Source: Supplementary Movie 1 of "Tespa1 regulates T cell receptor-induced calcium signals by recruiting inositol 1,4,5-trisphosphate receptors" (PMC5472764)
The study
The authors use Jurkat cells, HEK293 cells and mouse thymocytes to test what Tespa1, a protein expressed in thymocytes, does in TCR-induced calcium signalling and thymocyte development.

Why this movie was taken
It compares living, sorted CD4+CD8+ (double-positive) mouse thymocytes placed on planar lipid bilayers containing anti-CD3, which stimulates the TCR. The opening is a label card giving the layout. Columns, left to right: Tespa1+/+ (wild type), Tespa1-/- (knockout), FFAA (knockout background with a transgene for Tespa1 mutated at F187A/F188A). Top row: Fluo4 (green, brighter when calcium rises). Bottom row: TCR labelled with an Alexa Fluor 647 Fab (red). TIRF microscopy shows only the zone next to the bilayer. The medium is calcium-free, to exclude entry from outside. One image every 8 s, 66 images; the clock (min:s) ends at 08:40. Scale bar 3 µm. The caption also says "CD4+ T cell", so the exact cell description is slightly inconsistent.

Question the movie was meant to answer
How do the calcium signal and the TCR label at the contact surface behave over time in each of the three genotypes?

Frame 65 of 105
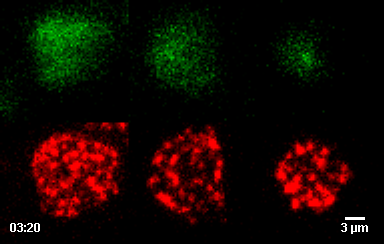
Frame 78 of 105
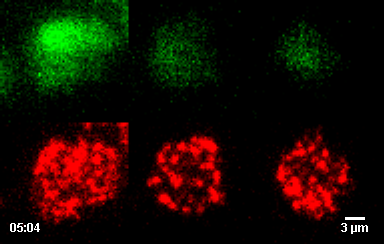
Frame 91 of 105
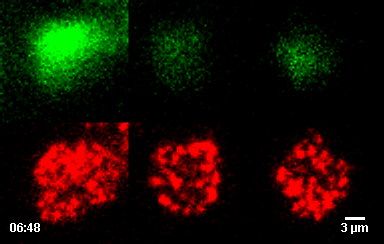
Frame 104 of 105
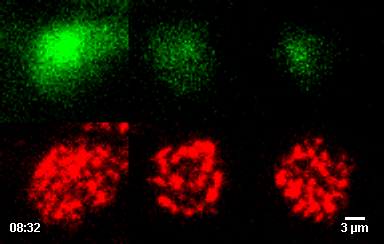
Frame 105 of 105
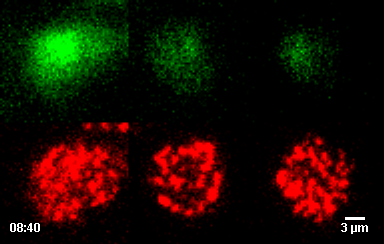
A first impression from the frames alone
Late second calcium rise starts after spreading is largely complete and does not run down in calcium-free medium. Seen: wild-type Fluo4 roughly plateaus, then climbs from about 03:52 and stays high to 08:40. The TCR footprint was already broad by about 02:40 and changes little during the climb. The first rise coincided with spreading, so flattening could have brought more dye into the TIRF zone; that explanation is much weaker for the second rise. Established: a finite ER store without outside calcium normally gives a transient signal. Inference: wild type may enter a regenerative state (IP3 receptor opening plus ER reuptake, or calcium feedback on PLC-γ1) that the mutants approach but do not enter. Slowed clearance, mitochondrial buffering, residual calcium entry or closer apposition at constant footprint remain possible. There is one main cell per genotype.

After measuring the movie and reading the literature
Normal thymocyte's calcium signal climbs late, then holds
In the one normal thymocyte that could be followed, the calcium-dye signal at the contact surface speeds up again after most spreading is done and stays high to the end, but the paper already plots a growing, lasting signal and nothing here shows a special self-sustaining state.

What cannot be tested comes first. There is one main cell per genotype, no other movie, no inert dye and no drug, so cause and calcium source are open. The only wider evidence, the mean of 12 wild-type cells in Figure 6b, shows no break where this cell has one.

Because TIRF sees only the lowest layer, a spreading cell can look brighter without more calcium. The first reader noticed a wild-type thymocyte that brightens a second time after spreading. In 1 of 1 wild-type cell this is real. Fluo4 goes from 31-36 (144-192 s) to 91-100 (288-312 s), then averages 97 to 520 s without decline. The break is at 224 s, range 192-264 s. It stays at 224 s in a fixed core of the early footprint, by mean, by median and after division by TCR label, while the TCR label itself slows. Newly covered area is therefore not the reason.

Several measurements cut the other way. The earlier slope is not zero, so there is a shoulder rather than a plateau. The contact still gains 12% area and 37% label. Saturation hides the plateau height. Fluo4 covers only about a third of the wild-type footprint at half-maximum and its bright spot moves, so cell shape may contribute. The FFAA cell also rises, about 1.8-fold from 192 to 288 s, then falls back; only the knockout stays flat. Size and persistence, not the existence of a rise, set this wild-type cell apart. An object at the panel edge flares and fades, meaning unknown.

The regenerative store state does not follow. The Results say calcium-free medium, but the complete imaging Methods name Hanks' solution and no chelator, so residual entry could sustain the signal. Bulk calcium-free traces in Figure 5c decline only mildly over about 120 s in all genotypes, so slow run-down is not special. Greater IP3R1 and pY353 at wild-type contacts fit stronger release, without showing a switch.

The source already displays the main effect: Figure 6a prints this cell and Figure 6b shows wild type rising to about 690 s while mutants level near 25. The text read does not discuss lateness, and no supplement plots it. The nearest other paper opened, PMC6336795, reports a sharp first calcium rise in a Jurkat cell. What remains new is one break in one cell.

Verdict: observation confirmed in one cell, mechanism undetermined, low interest.

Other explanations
1. Residual calcium entry as contributor to the persistence, about 35%, not exclusive of the main reading. For: the complete Ca2+ imaging Methods name Hanks' balanced salt solution and state neither calcium-free nor a chelator. Against: Results say all Ca2+ imaging was calcium-free; entry said not to differ between genotypes. Untested.
2. Cell-body settling, thickness or apposition as main cause, about 20%. For: no inert dye; Fluo4 half-maximum area is only 0.29-0.34 of the WT footprint and the bright spot changes shape and place; area and label still grow 12% and 37%. Against: label slows in the early core just as Fluo4 accelerates; KO and FFAA gain label without a sustained climb.
3. Illumination, focus or display artefact, about 7%. For: left and upper-right haze co-vary with the core (r 0.47-0.49). Against: blank corner dark; red does not follow green (r 0.18); break present in the median.
4. WT-only regenerative store-release state (first reader), about 7%. For: acceleration then hold; paper cites that pY353 raises IP3 affinity and reduces calcium-dependent inactivation, and pY353 and IP3R1 at the contact are higher in WT at 10 min. Against: graded rather than all-or-none data, smooth Fig. 6b mean, FFAA rise of 1.8-fold, no perturbation. Fig. 5c bulk DP traces in calcium-free medium also decline only mildly over about 120 s in all genotypes, so slow run-down needs no special WT state.
5. Slower clearance or mitochondrial handling: not testable, under 10%.

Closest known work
Nearest is the source, PMC5472764 (opened): same cell and an averaged curve of the same sustained rise; left as new is only the break at about 224 s in one cell.
PMC6336795 (opened passages), nearest other paper: Fluo-4 at the synapse of a Jurkat cell on anti-CD3 spikes sharply amid gradual GRB2 build-up, read as a recruitment threshold. Same: abrupt calcium rise on gradual build-up. Differs: first rise, Jurkat, no Tespa1.
PMC4956410 (opened passages): ER enters the TIRF zone of Jurkat cells within minutes and gathers centrally; its calcium-free solution contains 1 mM EGTA. Differs: no Tespa1, no such late rise in the passages read.
PMC5900011 (opened passages): Fura-2 in single Jurkat cells on anti-CD3 bilayers in 1 mM calcium. Differs in medium, dye and cell.
PMC9810531 (opened passages): Nir3 and PIP2 replenishment support calcium in DP thymocytes; a possible late supply of IP3.
PMC8906516, PMC8113648 (search openings only): models of ORAI-dependent microdomains.

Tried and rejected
Area growth as the sole cause: rejected in this cell by the fixed early-core test. Saturation as the cause of the rise: rejected by the median; it does trim the plateau. Uniform offset or gain change: blank corner 0-1.8. Repeated frames: none in range. Contamination by the left neighbour: its flare starts at 288 s, after the break. Sideways shift of constant glow: upper and lower parts both brighten. Shared second phase in the population: not seen in Fig. 6b by eye; not digitised because figures are not in the sandbox. Literature: no late rise of this design returned; word-matching searches, so absence is weak.

